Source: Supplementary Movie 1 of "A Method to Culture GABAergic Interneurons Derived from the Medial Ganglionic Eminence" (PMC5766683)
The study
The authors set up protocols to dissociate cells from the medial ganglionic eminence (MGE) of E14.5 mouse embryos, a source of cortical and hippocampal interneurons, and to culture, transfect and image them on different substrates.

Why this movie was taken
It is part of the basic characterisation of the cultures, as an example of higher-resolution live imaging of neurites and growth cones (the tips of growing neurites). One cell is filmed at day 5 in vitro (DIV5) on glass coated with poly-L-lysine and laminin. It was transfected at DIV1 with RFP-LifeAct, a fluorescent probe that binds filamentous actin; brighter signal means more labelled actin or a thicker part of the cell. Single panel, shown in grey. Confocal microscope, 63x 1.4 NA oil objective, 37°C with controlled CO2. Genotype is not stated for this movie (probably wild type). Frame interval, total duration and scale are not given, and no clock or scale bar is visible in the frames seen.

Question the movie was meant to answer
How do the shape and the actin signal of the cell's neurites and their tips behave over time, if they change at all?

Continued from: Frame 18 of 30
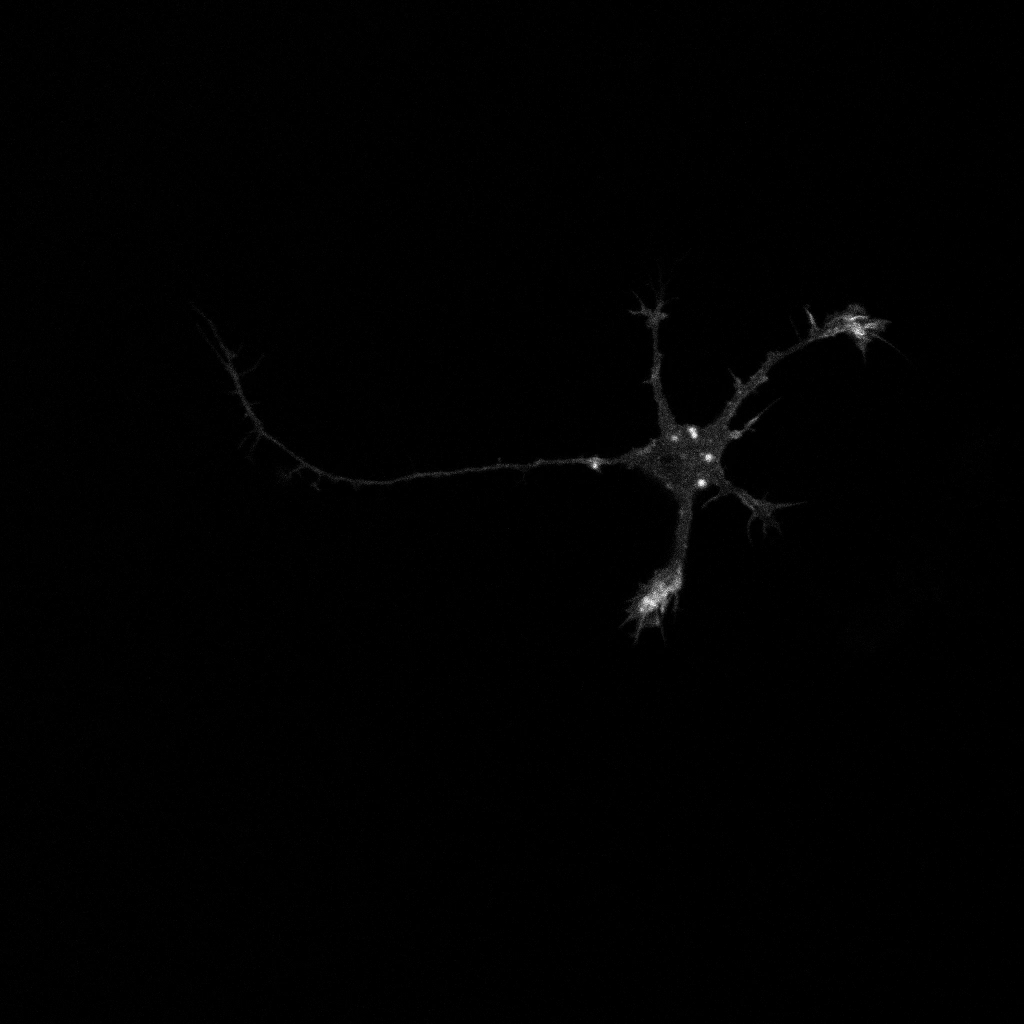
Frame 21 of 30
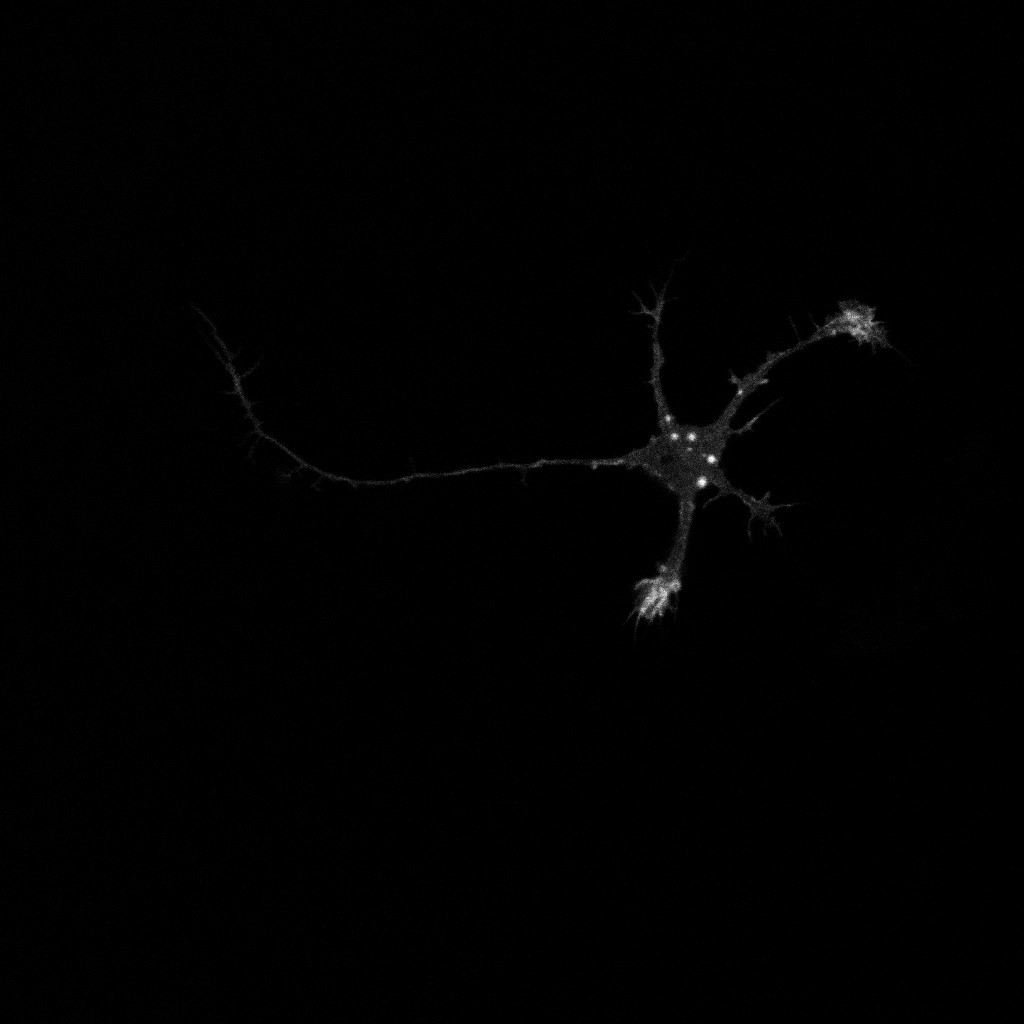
The cone below the soma abandons its oblique reorientation. Its elongated body first draws in and puts a short lobe out on one flank. That lobe dims and is lost, leaving F-actin in several nearly parallel bundles behind a front that has gained nothing. Filament assembly probably shifts between sectors faster than adhesion and microtubules can stabilise any one of them. At its neck a small, round, ring-like actin body forms, perhaps a folded ruffle or a closing macropinosome. The distal cone likewise trades lengthwise bundles, which briefly push along its forward filopodium, for a broad, spiky mesh with more F-actin but no lasting advance.

At the former swelling, the bump across from the lasting spike sharpens into a second projection. This favours an anchored site of repeated actin assembly, and means the collapse I described was not final. A bright spot at the spike's base flashes where one did six frames ago, so it is probably an actin patch. The probable axon's basal patch fades in place as its spur shrinks, also fitting a cycle of assembly and disassembly, while a midway spur regrows.

In the soma, the close pair becomes one spot, perhaps by fusion, departure or focus change. A new spot appears at the base of the neurite opposite the cone; its origin is unclear, though an organelle entering the neurite is plausible.

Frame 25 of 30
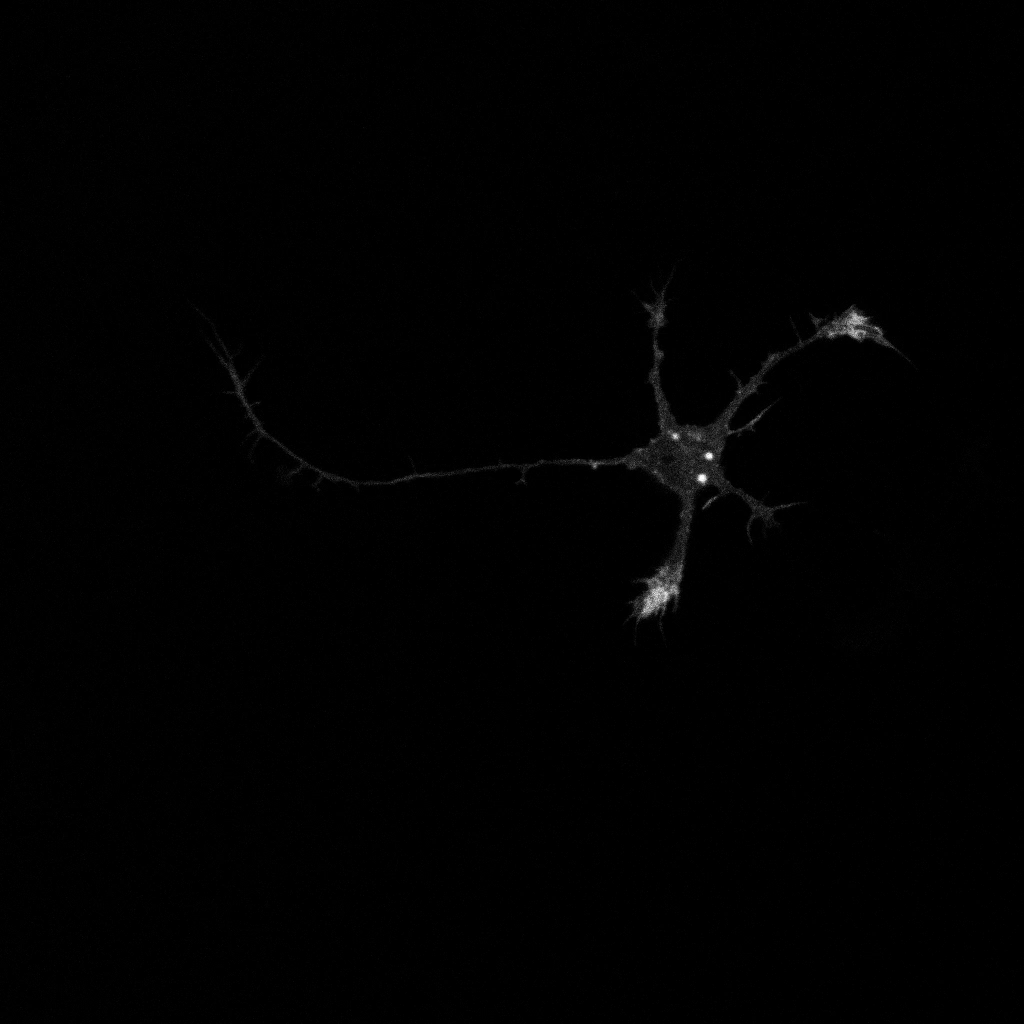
The neuron completes another protrusion cycle at the former swelling. Its lasting spike lengthens quickly into a club-tipped process, then thins and returns to its usual length, while its partner across the shaft shrinks to a stub. Actin assembly probably outpaced disassembly only briefly. The bright spot at the spike's base fades, returns in place and dims again, keeping step with an actin patch.

The distal cone widens its mesh, then gathers F-actin into thick, arched bundles that partly recompact. One flank repeatedly fills and tapers along the long forward filopodium, whose tip stays put, so the cone pushes along an existing guide without holding the ground. The arches could be actin arcs or folded margin. The cone below the soma sends out an oblique lobe and loses it, while the round actin body at its neck shrinks to a spot and blurs away. The opposite neurite's tip gathers a denser F-actin patch behind filopodia that persist.

The spot at that neurite's base moves back beside a somatic spot before only one remains, so it probably returned rather than travelled outward. A neighbouring spot breaks into fainter ones and blurs, perhaps dispersing or leaving focus. The probable axon's basal patch re-brightens, then fades.

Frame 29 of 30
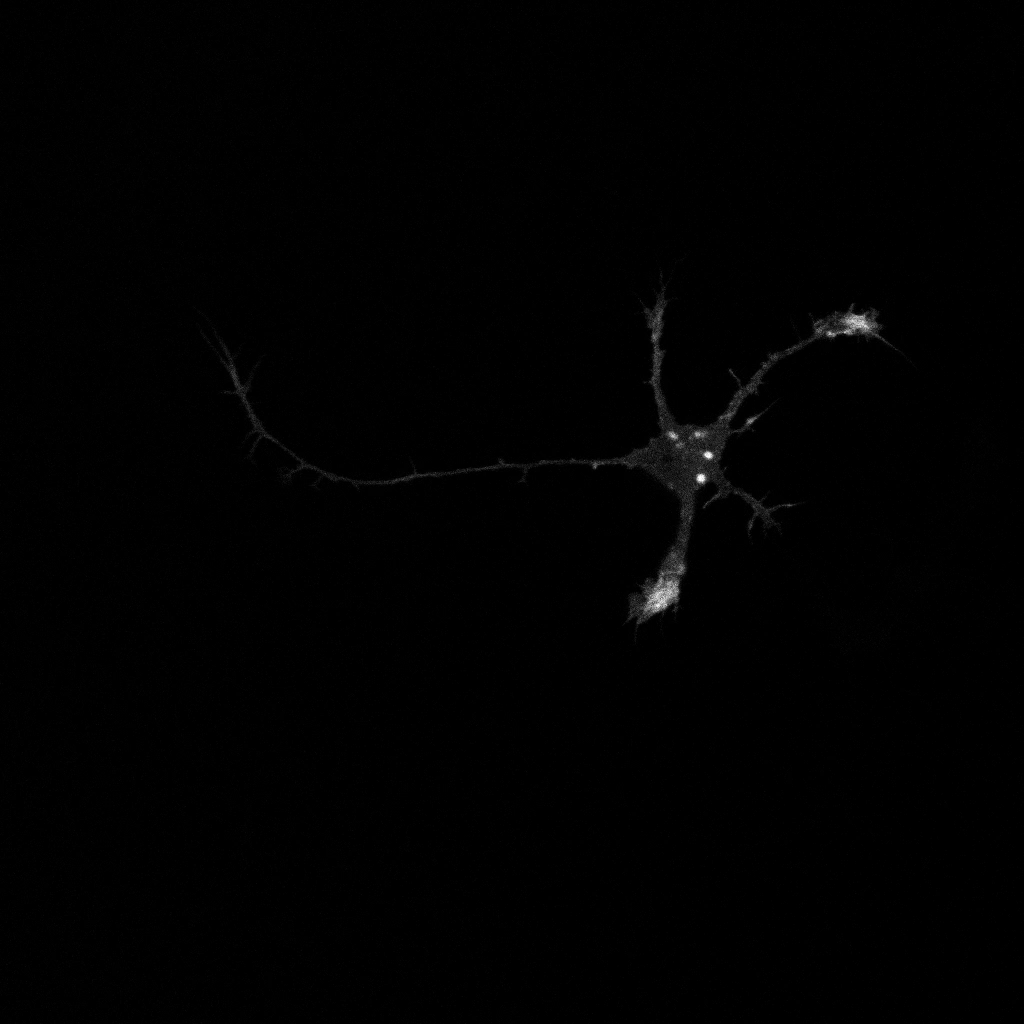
The interneuron keeps cycling actin at its tips without converting it into outgrowth. The cone below the soma first aligns its F-actin obliquely, then opens into a spiky star, rounds up, and finally stretches along one flank while a dim, flat lobe remains on the other. Its front gains nothing, so assembly is probably balanced by rearward flow and disassembly. A thin F-actin line now crosses its neck, perhaps a contractile arc or a membrane fold. The distal cone loses its arched bundles, compacts, then lengthens again; the flank withdraws from its forward filopodium, leaving that filopodium thin but still in place. At the cone's rear an actin ring opens and tightens to a spot within three frames, probably a circular ruffle or closing macropinosome.

The opposite neurite's tip now holds more F-actin than in most earlier frames, behind filopodia that dim but remain. The former swelling briefly thickens around its spike, then slims again, fitting another cycle at the anchored site.

In the soma, the blurred spot resolves into several and becomes compact again, so clustered organelles or focus shifts now fit better than dispersal. The probable axon's shaft still holds its course and its basal patch stays dim. Near the axon's far end, a side filopodium's base has slid along the shaft toward the soma while its tip stays close to its earlier place, as a tethered filopodium would.

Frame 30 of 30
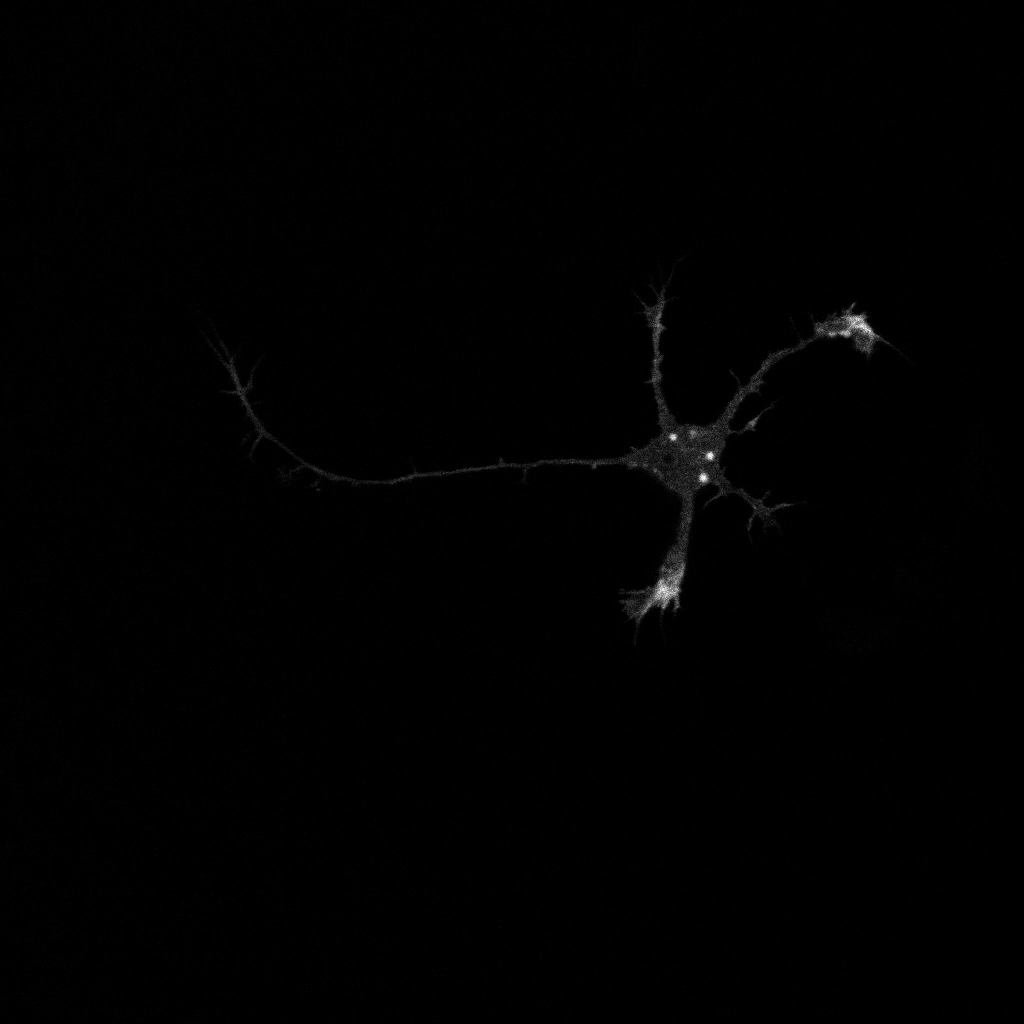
The cone below the soma ends the movie by opening a new sector instead of advancing. Its elongated F-actin body condenses into a bright patch nearer the neck, while the dim flank lobe persists and spreads sideways, now ribbed by straight bundles, with short filopodia on the other flank. Probably new bundles support the veil as older filaments are disassembled or drawn rearward. The line across the neck is no longer distinct, so it was transient.

The distal cone shifts F-actin toward its front and pushes a lobe out on one flank, keeping the forward filopodium but gaining little ground. The opposite neurite's splayed filopodia brighten again in the places they have held, around a dense base. In the soma, one spot becomes rounder as its fainter neighbours dim, through clustering or focus change.

Overall, the interneuron remodels actin continuously behind long filopodia whose tips mostly stay where they began, and the probable axon's end also holds: exploration without sustained outgrowth or a stable new branch. The balance of F-actin did shift, though: the former swelling has lost most of its bright actin, while the distal cone carries about half as much signal again as early in the movie.

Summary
This young MGE-derived interneuron explores through its neurite tips while its main shafts and most of its longest filopodia hold their places. In growing neurons generally, actin assembly pushes the membrane, myosin II and filament turnover draw actin rearward, and adhesion plus microtubules turn protrusion into growth. Here, times are frame numbers only.

The distal growth cone extended slightly by frame 4, then alternated among mesh, bundles and lobes, pushing along a standing forward filopodium (frames 19, 22 and 24) without keeping the ground. The cone below the soma split by frame 8, filled its cleft and showed a side lobe by frame 10, withdrew it by frame 12, and kept reorienting until it opened a bundled flank veil at frame 30. The actin-rich swelling on the distal cone's neurite shifted outward by frames 10–12 and collapsed by about frame 17; one spike there persisted throughout and flared briefly at frame 22. As the swelling faded, the distal cone's LifeAct signal rose about 1.5-fold between the first and last ten frames. The probable axon's shaft and end stayed in place beneath changing spurs. Assembly and removal of actin were probably nearly balanced at each tip, and no new branch was established.

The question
The movie answers partly. Neurite tips clearly change: the cone below the soma goes from a fan (frame 1) to a split front (frame 8), a compact body (frame 15), parallel bundles (frame 21) and an asymmetric veil (frame 30), while its LifeAct signal shifts among mesh, bundles and patches. The distal cone also remodels and gains F-actin, without sustained advance. The probable axon's end lies in view and shows no net outgrowth. Shafts change little apart from local actin sites; the clearest retraction is the thin process beside the swelling, which loses about 40% of its length, mostly between frames 9 and 10, and does not regrow.

Rates cannot be given without time and scale. LifeAct alone cannot separate more F-actin from a thicker cone. One cell cannot show how typical this is, and molecular causes remain untested.

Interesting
First, cones and side spikes remodel behind filopodia whose tips barely move for 30 frames, although actin in them brightens and dims. They may be adhesion tethers or retraction fibres that the cone probes along. I am confident of the fixed tips, not of their cause. Image paxillin or integrin with LifeAct, vary laminin, sever single filopodia, and measure actin flow by speckle imaging.

Second, the swelling's actin moved partway outward and faded before the distal cone gained actin. In hippocampal neurons, actin waves travel to the tip and transiently enlarge the growth cone without net elongation [PMC5741660]. Here no patch was seen to reach the cone, so a wave that died, followed by an independent gain, fits as well; confidence in a link is low. Add a volume marker and photoconvertible actin, and inhibit Arp2/3. Actin also flashes repeatedly at fixed shaft sites: the spike's base (frames 15, 21 and 23) and the probable axon's base (frames 6, 12 and 18).

Third, bright spots in the soma move, pair and change in number, and one probably returned from a neurite base (frames 21–23). Organelles holding the probe, perhaps endolysosomes, seem more likely than fixed aggregates; confidence is moderate because focus may vary. Actin rings that form and tighten at the cones (frames 20–24 and 26–28) may be macropinosomes feeding such organelles, which is a guess. Co-image LAMP1 and a fluid-phase dextran in z-stacks, and compare RFP alone.

